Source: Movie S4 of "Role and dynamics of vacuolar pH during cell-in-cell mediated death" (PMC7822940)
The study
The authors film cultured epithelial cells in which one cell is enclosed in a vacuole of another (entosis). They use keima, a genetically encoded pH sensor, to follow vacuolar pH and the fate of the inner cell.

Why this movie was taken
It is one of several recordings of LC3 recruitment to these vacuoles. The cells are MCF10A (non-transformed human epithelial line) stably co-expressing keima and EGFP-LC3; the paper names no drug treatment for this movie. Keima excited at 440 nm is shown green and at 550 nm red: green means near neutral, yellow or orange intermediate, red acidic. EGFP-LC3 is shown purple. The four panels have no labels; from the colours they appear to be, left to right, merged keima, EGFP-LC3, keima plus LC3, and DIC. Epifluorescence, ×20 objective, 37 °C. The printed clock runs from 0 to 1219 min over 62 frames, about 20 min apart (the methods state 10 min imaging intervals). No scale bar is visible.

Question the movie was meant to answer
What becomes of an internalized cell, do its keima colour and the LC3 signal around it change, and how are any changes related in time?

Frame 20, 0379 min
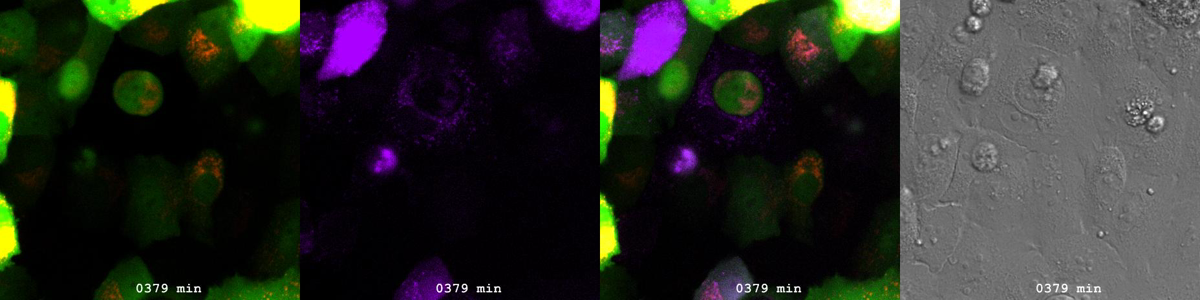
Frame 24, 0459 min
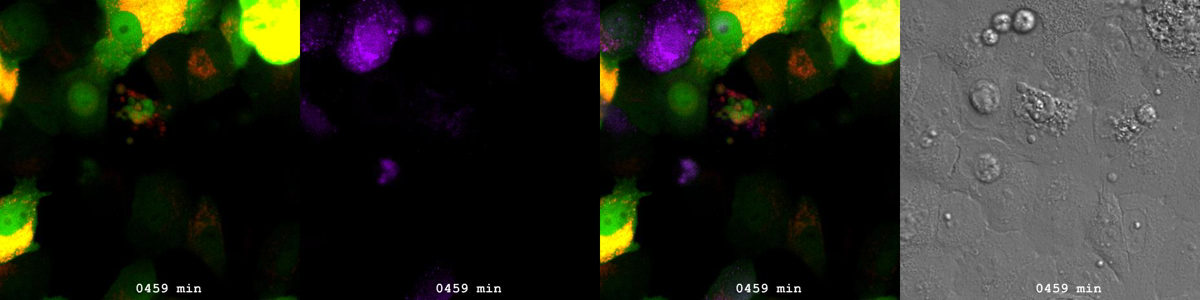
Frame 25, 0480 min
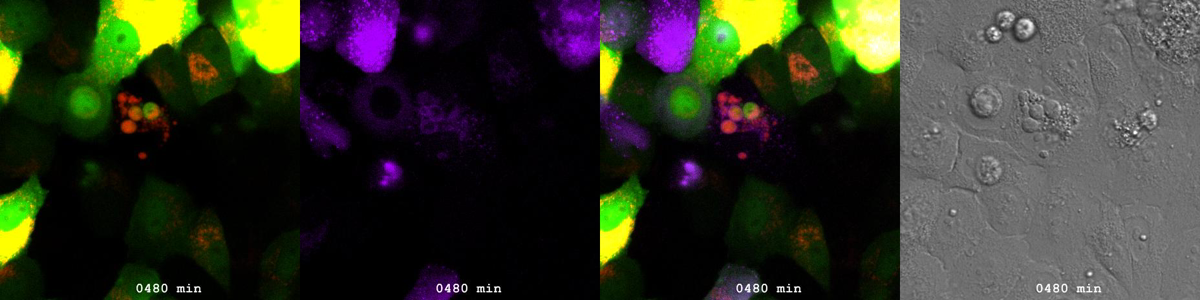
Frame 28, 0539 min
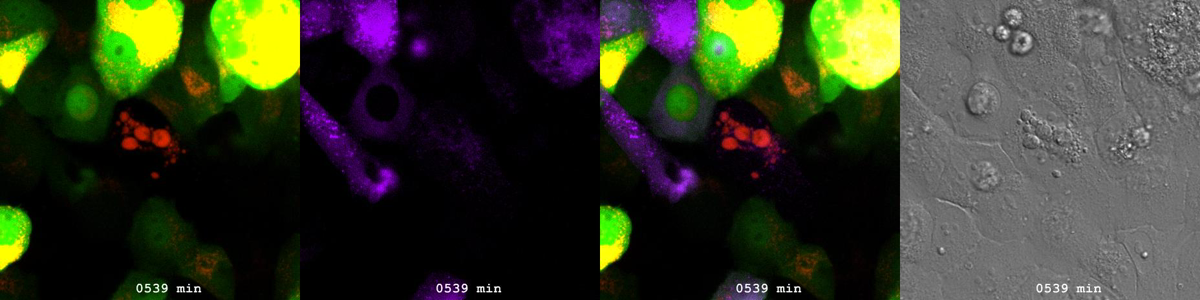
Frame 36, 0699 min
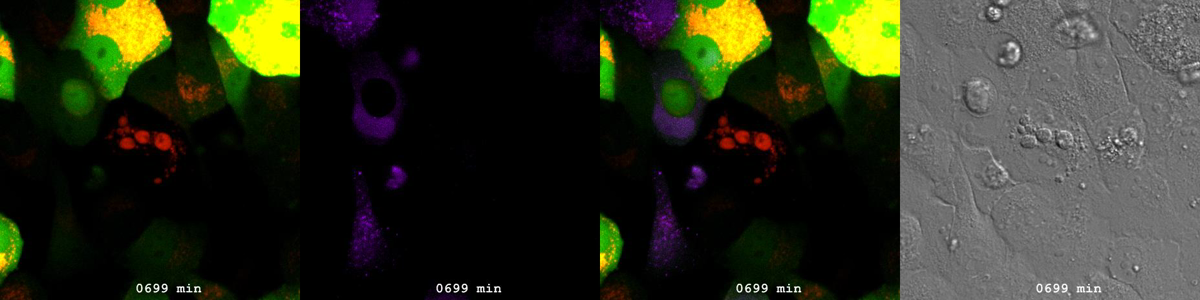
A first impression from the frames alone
Each fragment acidifies on its own clock, and a faint LC3 outline appears during the pH fall, then disappears. Seen: neighbouring round pieces differ in keima state at 459-480 min. At 480 min faint LC3 outlines lie on the larger pieces that are acidic or partly acidic, but not on the piece with a near-neutral core. That piece turns intermediate at 500 min, gains an outline then, and is acidic by 519 min; its outline is mostly gone by 539 min. Established: host LC3 on entotic vacuoles is usually described as preceding lysosome fusion, although acidification first is also known. Inference: after one enclosed cell breaks up, each piece sits in its own compartment, and LC3 may respond to acidification or lumenal stress (a V-ATPase-linked, CASM-type response) instead of starting it. The outlines are weak, sampled every 20 min, and could partly be host cytoplasm squeezed between vacuoles.

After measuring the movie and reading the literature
Pieces of a swallowed cell acidify one by one
In one swallowed cell that broke up inside its host, three neighbouring pieces turned acidic at staggered times and each showed a faint, passing LC3 outline around then, but the movie cannot show which change comes first or whether dimming of the pieces makes part of the outline.

What is missing comes first: no test in this movie can set LC3 and pH in order, or prove that the outlines are lipidated LC3. It has 20 min steps, no membrane marker, and EGFP-LC3 probably in both cells.

An enclosed epithelial cell breaks up at about 400-460 min. From 480 min three large pieces can be followed. All three turn acidic, at different times: the keima display ratio over 480, 500, 519 and 539 min runs 3.2 to 6.4 in C, 2.0 to 5.6 in B and 1.3 to 5.5 in A. This fits separate compartments maturing one by one, though their membranes are not labelled. It is one cell and three fragments.

LC3 outlines are clear in two of three. C is best when first seen, B at 500 min; random circles nearby seldom match them. A has no ring at 480 min and a modest one at 500-519 min. The outline and the acidification share the order C, B, A. B's outline still stands at 539 min, later than the first reader says, and the 559 min frame is too dim and clipped to judge.

Several results count against a simple recruitment story. Inside the pieces the LC3 channel darkens as they acidify, as acid-dimmed EGFP would. B's ring is most contrasted at 500 min because its centre and surroundings darken; its rim does not brighten (79 to 72). Only A's rim rises (50 to 68). Rims above the host signal in B and C argue that quenching is not everything, but packed host cytoplasm remains possible. Onset was seen in one of three pieces, within the same step as its pH change; at 459 min most LC3 pixels are clipped to zero.

No other movie viewed shows such fragments. In S3 a whole-vacuole ring is present as the keima ratio climbs (frames 17-21). In S5 it comes about 30 min after an already acid keima signal collapses. These two cases do not share one pH direction.

The paper reports the main event. Figs 3G and 4B show the 480 min frame with LC3 on apoptotic bodies and pieces of mixed colour; Figs 3H and 4D plot whole events; the authors read acidification as the result of LC3. The nearest other paper opened, PMC9082624, shows LAMP1 before LC3 on entotic vacuoles, LC3 blocked by bafilomycin, and LC3 before marked acidification on zymosan phagosomes. That makes the V-ATPase link known and acidification itself a weaker trigger.

Verdict: staggered acidification confirmed (3 of 3 fragments, one cell); outlines clear in 2 of 3; cause undecided. What is left as new is timing per compartment, a modest extension.

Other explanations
1. Apparent rings from EGFP quenching plus thin host cytoplasm or puncta between packed vacuoles (about 0.3 as the main cause). For: LC3-channel lumen is dimmer in the more acidic pieces (480 min: C 37, B 47, A 48; 519 min: 13, 24, 39); B's peak contrast at 500 min is made by darkening; EGFP dims in acid (established knowledge). Against: rims of B and C are about 1.5-2.4 times the surroundings at 480-500 min, A's rim gains brightness, and rims fade after the lumen is dark. Whether the inner cell's EGFP-LC3 is what dims was not tested.
2. LC3 first, driving lysosome fusion and acidification: the authors' view. Sampling allows it. In S3 a ring is visible at keima ratio 0.49, 0.92 and 2.0 while the ratio climbs to 4.3 (frames 17-21); LC3 before frame 17 was clipped to zero, so its onset is also uncertain.
3. Acidification or lumenal stress triggers LC3 (first reader). Not excluded; no perturbation tests it here. S5 does not show a simple pH-fall trigger: the vacuole was already acid, its red signal collapsed from 253 to 13 between 330 and 360 min, and the strong rim came at 390-410 min. Leak, degradation or stress are possible, untested.
4. Noise or compression alone: unlikely (<0.05) for B and C; possible for A.

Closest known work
PMC7822940 (source; opened): the same cell, LC3 on apoptotic bodies after death at lower pH. Left as new: per-fragment timing within one host, n = 3 fragments in one cell.
PMC9082624 (Hooper 2022; opened by passages): Rab7, LAMP1 and V-ATPase reach phagosomes before LC3; LAMP1 precedes LC3 on MCF10A entotic vacuoles (23 vacuoles); bafilomycin blocks LC3 recruitment; LC3 precedes significant LysoTracker acidification on zymosan phagosomes. So a V-ATPase-linked response is already shown for entosis, and acidification itself was not a prerequisite in LAP. Differs: no apoptotic fragments found in the passages read, no keima.
Abstracts or titles only, not opened: PMC9604538, PMC8567314 (V-ATPase-ATG16L1 axis); PMC11212964/PMC11581207 (LC3 in polar-body corpse breakdown); PMC8769646 (autophagosomes recruited to apoptotic-cell phagosomes, another possible source of rim LC3). Florey 2011/2015 known only as cited in PMC9082624.

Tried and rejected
The first automatic S3 vacuole finder failed (S3 rows of a check discarded). A restricted search is used only for frames 17-21; frames 13 and 15 sit on the search border, frames 16 and 24-25 are misfits, so no pre-ring keima baseline is claimed. Cross-frame LC3 normalisation was not possible: gain and clipping vary. Frames 24, 29 and 31 were not used to claim LC3 absence. Fading as only global dimming was rejected for 480-539 min. Noise was rejected for B and C with the random-circle null, which also gives no ring for A at 480 or B at 579 min. A separation of quenching from recruitment was sought in rim, lumen and outside values and remains incomplete. S1, S2 (no LC3 shown) and S6 (no fragments seen) were not informative.

